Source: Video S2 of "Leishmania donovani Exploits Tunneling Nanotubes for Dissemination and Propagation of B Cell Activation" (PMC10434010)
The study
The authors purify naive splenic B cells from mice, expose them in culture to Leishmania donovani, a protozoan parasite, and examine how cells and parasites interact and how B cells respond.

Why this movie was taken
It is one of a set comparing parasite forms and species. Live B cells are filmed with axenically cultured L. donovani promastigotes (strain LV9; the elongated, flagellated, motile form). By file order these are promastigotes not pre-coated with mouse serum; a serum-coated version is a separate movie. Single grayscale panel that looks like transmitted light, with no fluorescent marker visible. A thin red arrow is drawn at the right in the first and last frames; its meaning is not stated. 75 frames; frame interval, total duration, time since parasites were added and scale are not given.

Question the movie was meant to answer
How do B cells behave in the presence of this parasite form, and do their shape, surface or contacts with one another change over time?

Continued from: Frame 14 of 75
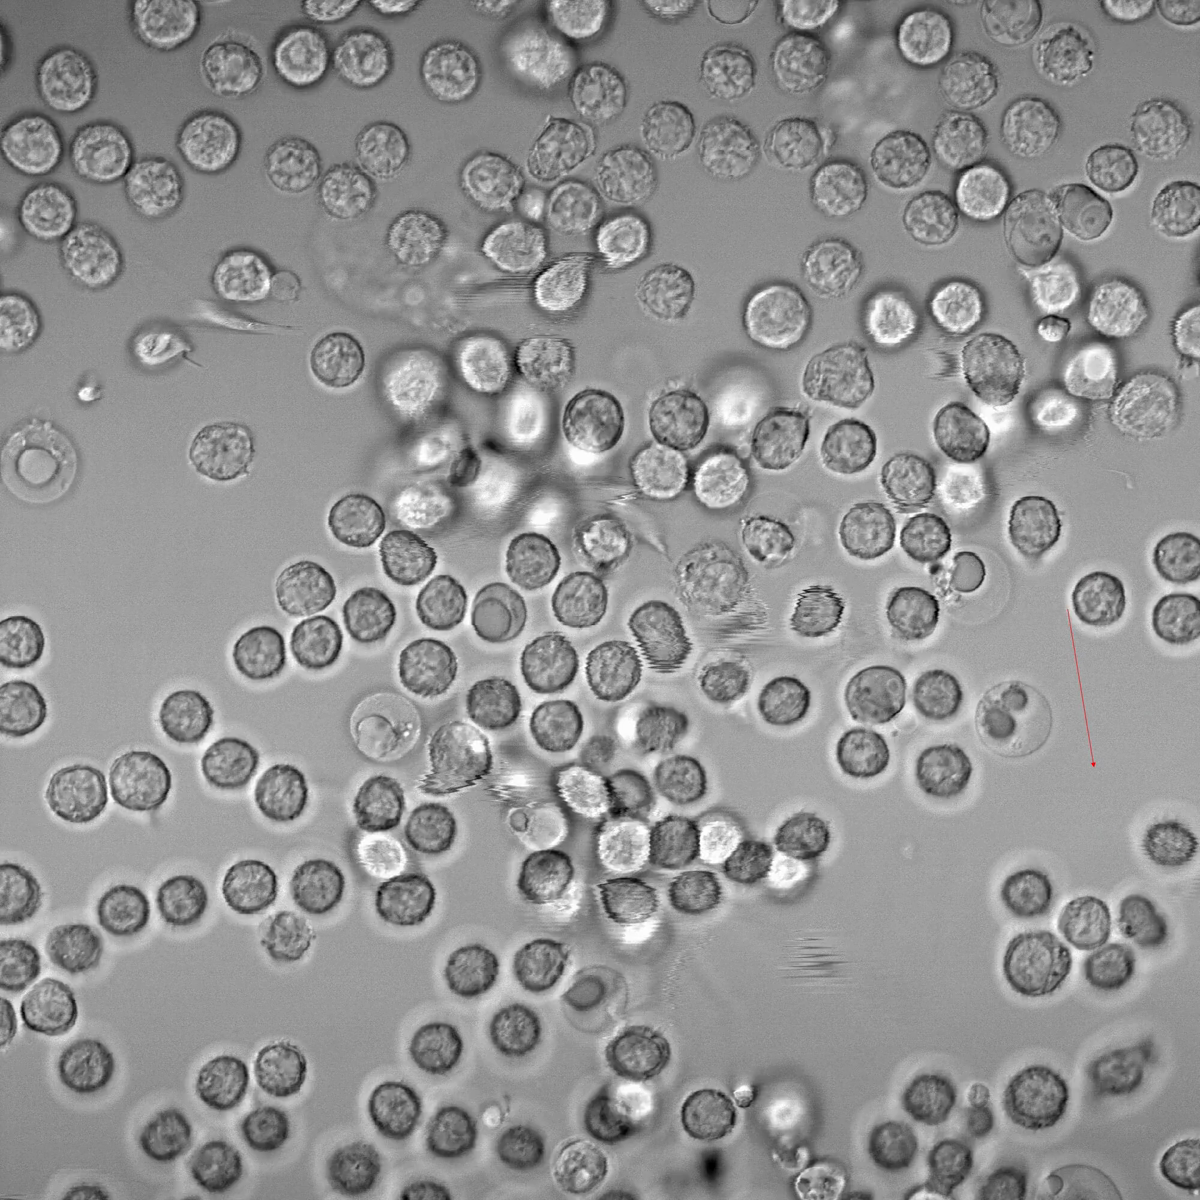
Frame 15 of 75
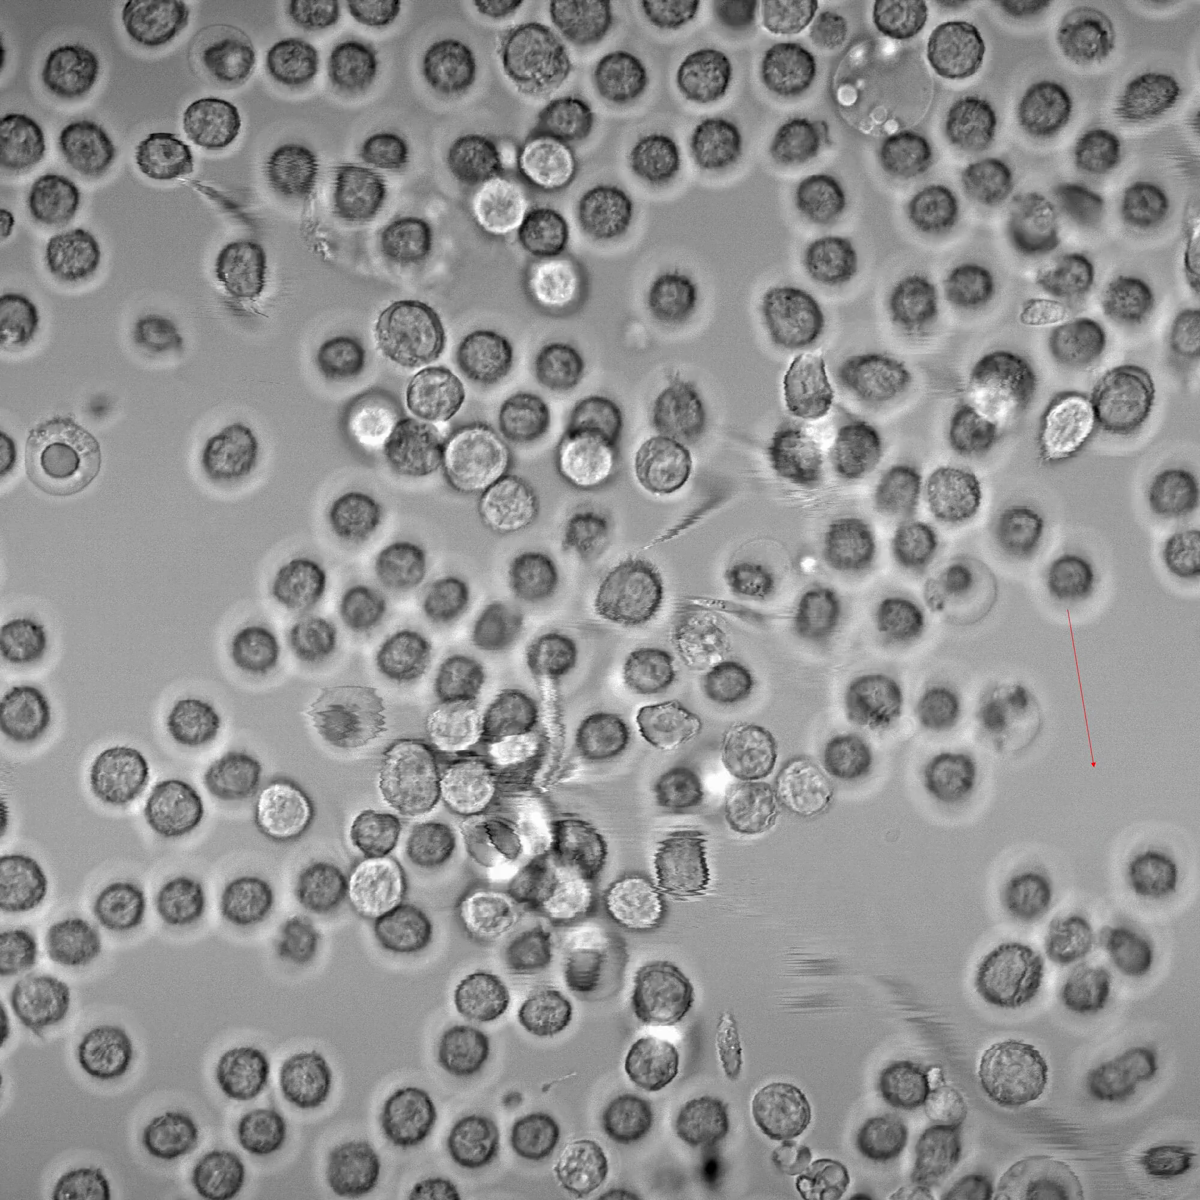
The two B-cell stacks have not held. The upper one opens into a loose, mostly single-layer arc, so parasite entanglement, if it drew those cells together, was not a lasting tether. The lower chain breaks up too, while a dense, multilevel pile forms just to its left, beside a long wavering streak that is probably a beating parasite. Outlying chains keep their neighbours, so this remains local stirring.

Several promastigotes now lie right beside B cells. One blurred streak narrows to a point at a large, granular cell, and another trails from a small cell at the upper left. Promastigotes can attach by the flagellar tip, leaving the body to swing, so these may be brief attachments, although chance overlap is possible. Neither cell is clearly deformed beyond scan serration.

The general darkening of the B cells reflects refocusing, which also sharpens a vesicle-filled ghost near the top that was previously a blur, so it is not a new death.

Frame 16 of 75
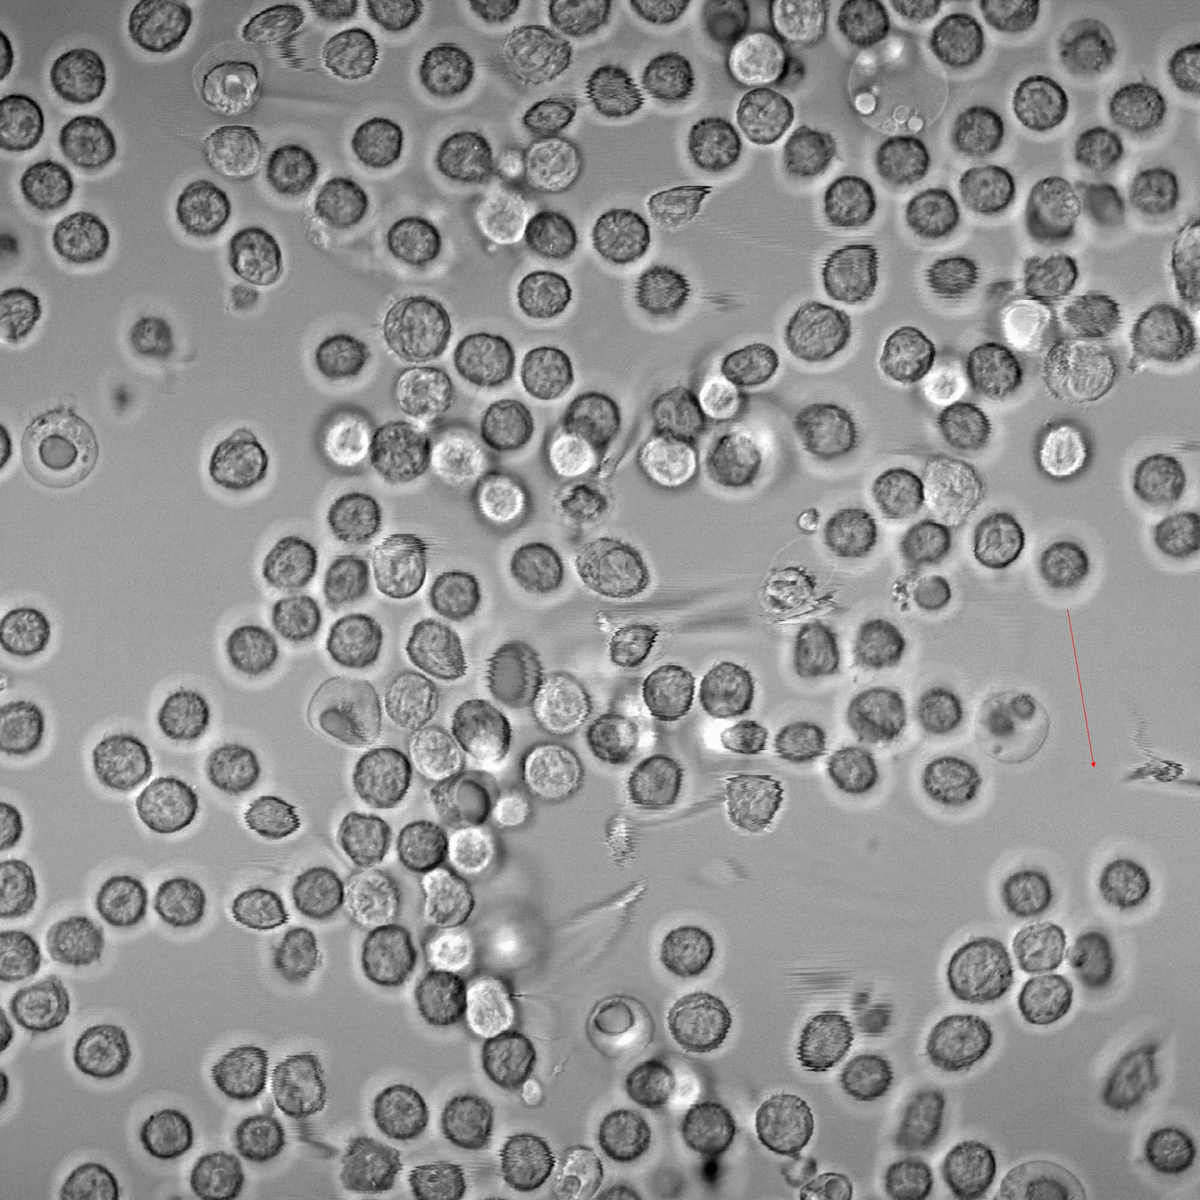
Swimming parasites keep dismantling the B-cell piles as quickly as they form. The dense central pile has opened into a winding chain, still a few cells deep in places, and a looser group to its right. Between them lies a space largely free of B cells but crossed by several blurred, tapering promastigotes, so beating there has probably pushed the cells aside. An outlying B-cell group at the lower right shifts but keeps its members, as expected if stirring is local and weak contacts survive where it is gentle.

The streak pointing at the large, granular cell is gone. That cell remains oval and otherwise intact, so any flagellar-tip attachment was brief and left no obvious deformation. The beating source below the cluster stays in place, again favouring a tethered parasite.

A ballooned cell from the pile's lower edge probably now lies farther down, its compact remnant in sharper focus. This is transport of a cell already dying, not new lysis.

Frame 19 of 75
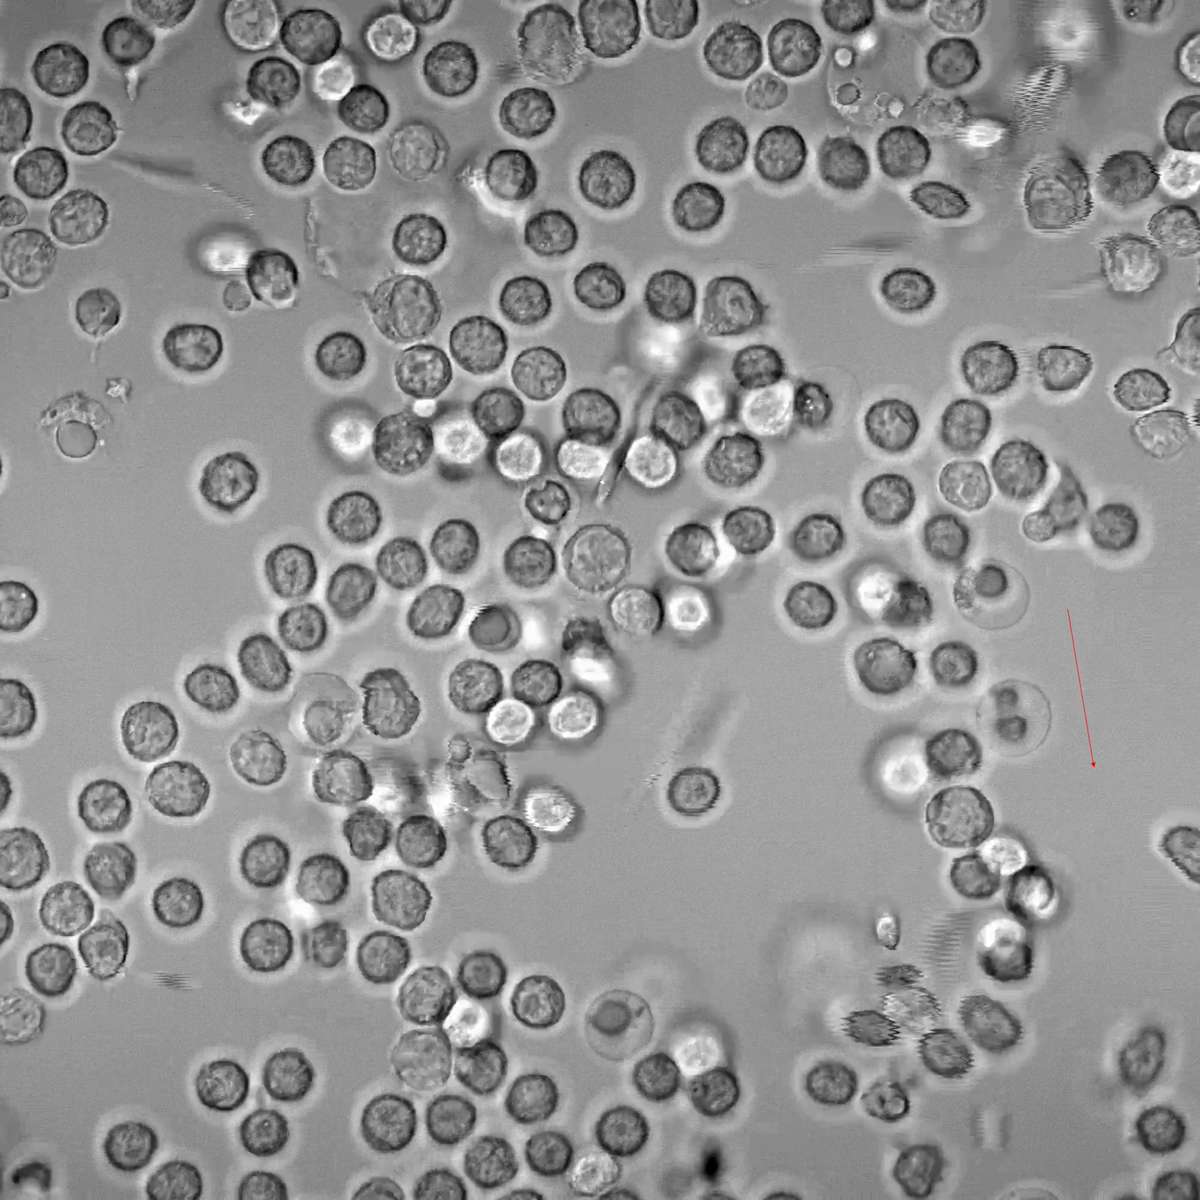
Parasite-driven stirring has cleared a broad space among the B cells and banked them up around it. The cells drop back to the left and into a winding chain along the right side, and several pass above the focal plane. One B cell left in the gap stays round with a blurred, probably swimming parasite beside it. The lower-right group that had kept its members is also broken up as beating streaks reach it, supporting the idea that its contacts survived only while flow was gentle.

The row of B cells above the gap is the exception. It keeps most of its members, with others stacked among them and a slender, parasite-like streak lodged between. I dismissed a lasting tether there too soon: an entangled parasite, weak adhesion or both may hold it.

At the left, a ballooned cell keeps its compact remnant and its cap of vesicles, while the outer envelope becomes faint. The speck beside it was already there. The envelope could have broken, but so thin a membrane also vanishes with a small focus shift, so rupture cannot be claimed.

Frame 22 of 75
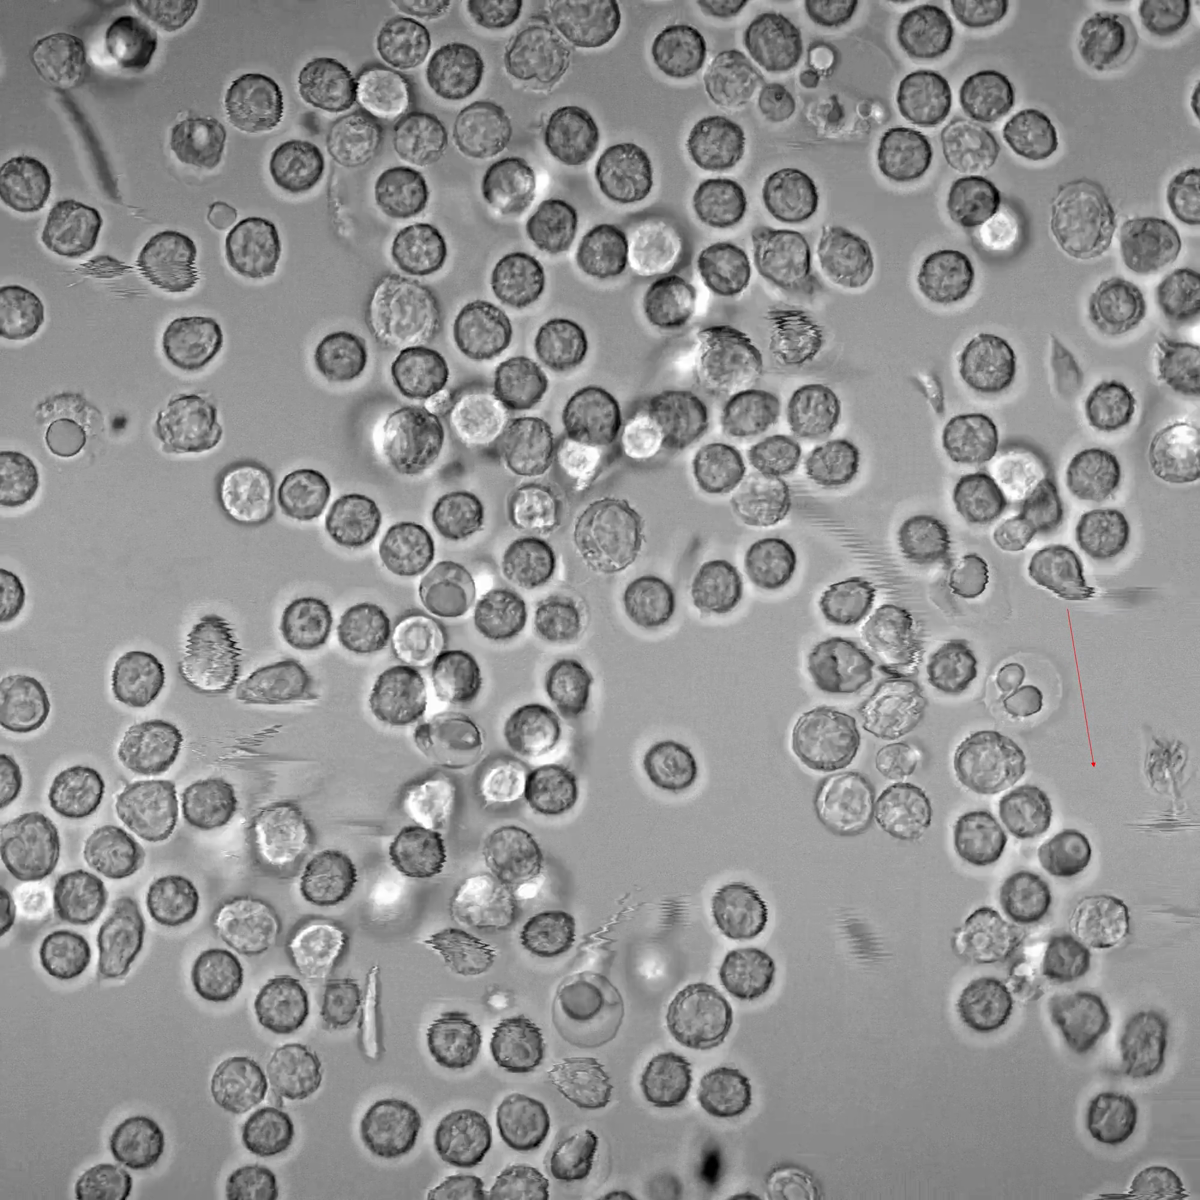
The crowded row above the gap seems to be held by more than flow. Its left and central members stay together although the parasite lodged between them, still visible at first, is no longer distinct, while the right end peels off into a looser group. Weak B-cell adhesion or a parasite now out of focus could hold that core. Elsewhere stirring continues: the lower-right group disperses, opening the gap downward, while paler, granular cells gather on its right bank. The lone B cell in the gap drifts slightly and stays round.

At the far right, one B cell tapers to a point facing a blurred streak, probably a promastigote tugging through an attached flagellar tip, though its edge is scan-distorted.

The dying minority shows no clear progression. A small body below the row displays a clear envelope, but it had one well before this and only lost it to focus, so this is not new ballooning. Near the tapered cell, a ballooned envelope looks irregular in a view whose edges are serrated by scanning, so collapse is not shown.

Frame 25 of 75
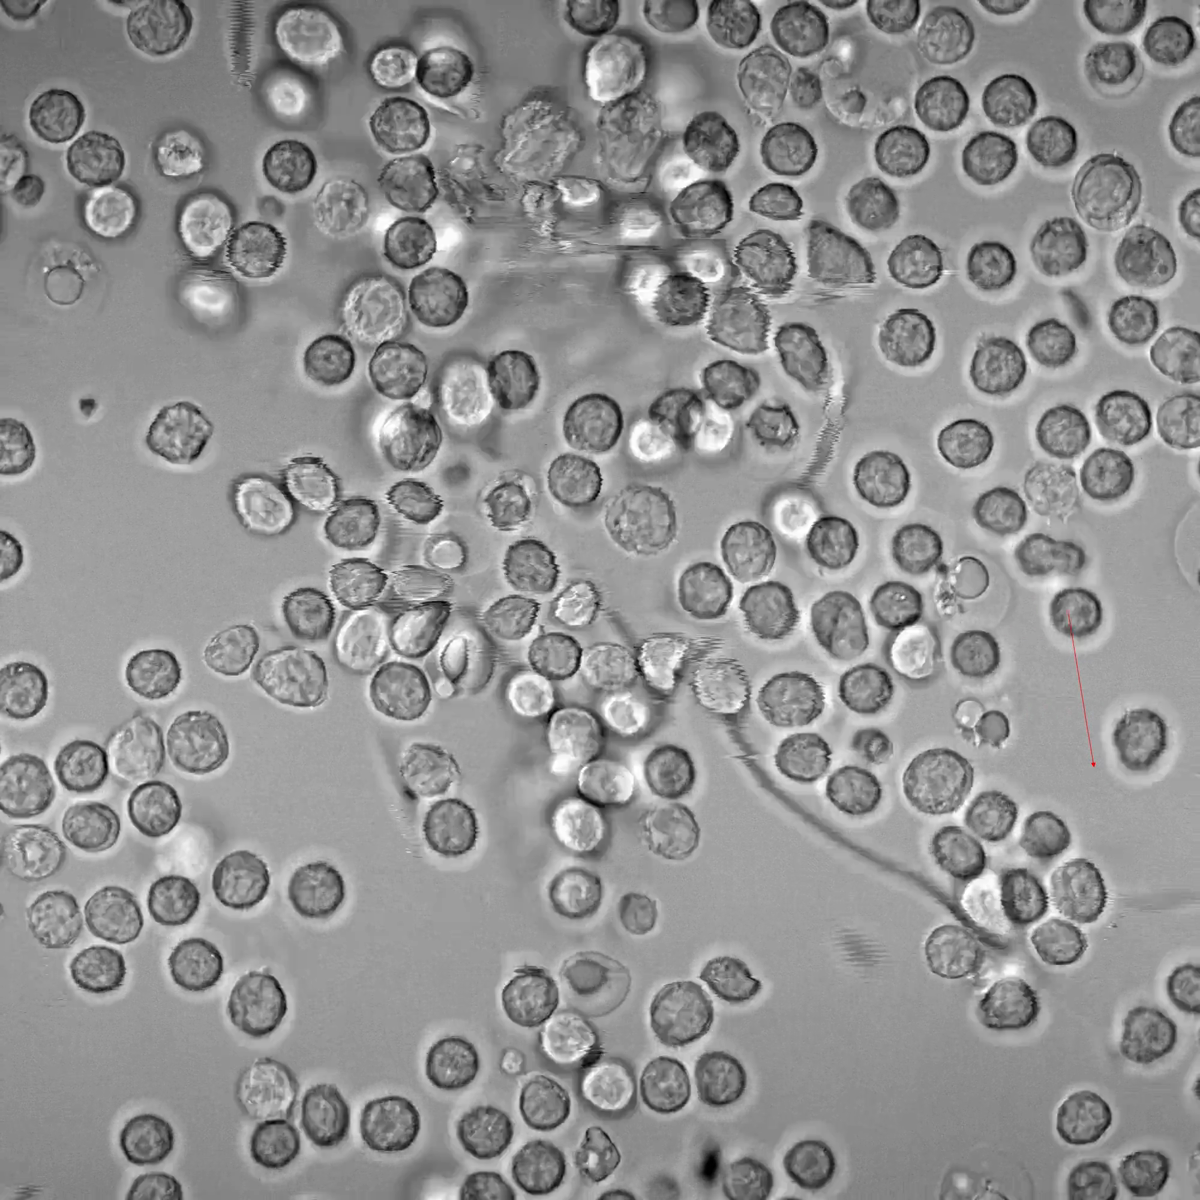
Parasite-driven stirring now reaches the B cells above the row. They are heaped into a blurred, multilevel pile crossed by streaks, while cells from the left move into the former gap as a loose column. The granular sheet beneath that area, still visible as a thin margin at first, disappears as granular lumps show up in the pile, so it was probably torn loose and swept up. The row's core survives only in part: one B cell keeps its place, but its stacked neighbours rearrange and separate from it, so any adhesion there is weak.

A long, curved filament, absent before, now runs from the column to the lower-right rosette, whose B cells have stayed together. It is probably a fast promastigote, its apparent length possibly exaggerated by scanning; a fibre is less likely but possible. Parasites could help hold the rosette, but it was compact before the filament appeared.

The tapered B cell near the right margin is apparently round again, so any tug deformed it only briefly. Just below it, two compact remnants keep their spacing while their shared envelope fades, as a focus shift could cause, so rupture is not shown.

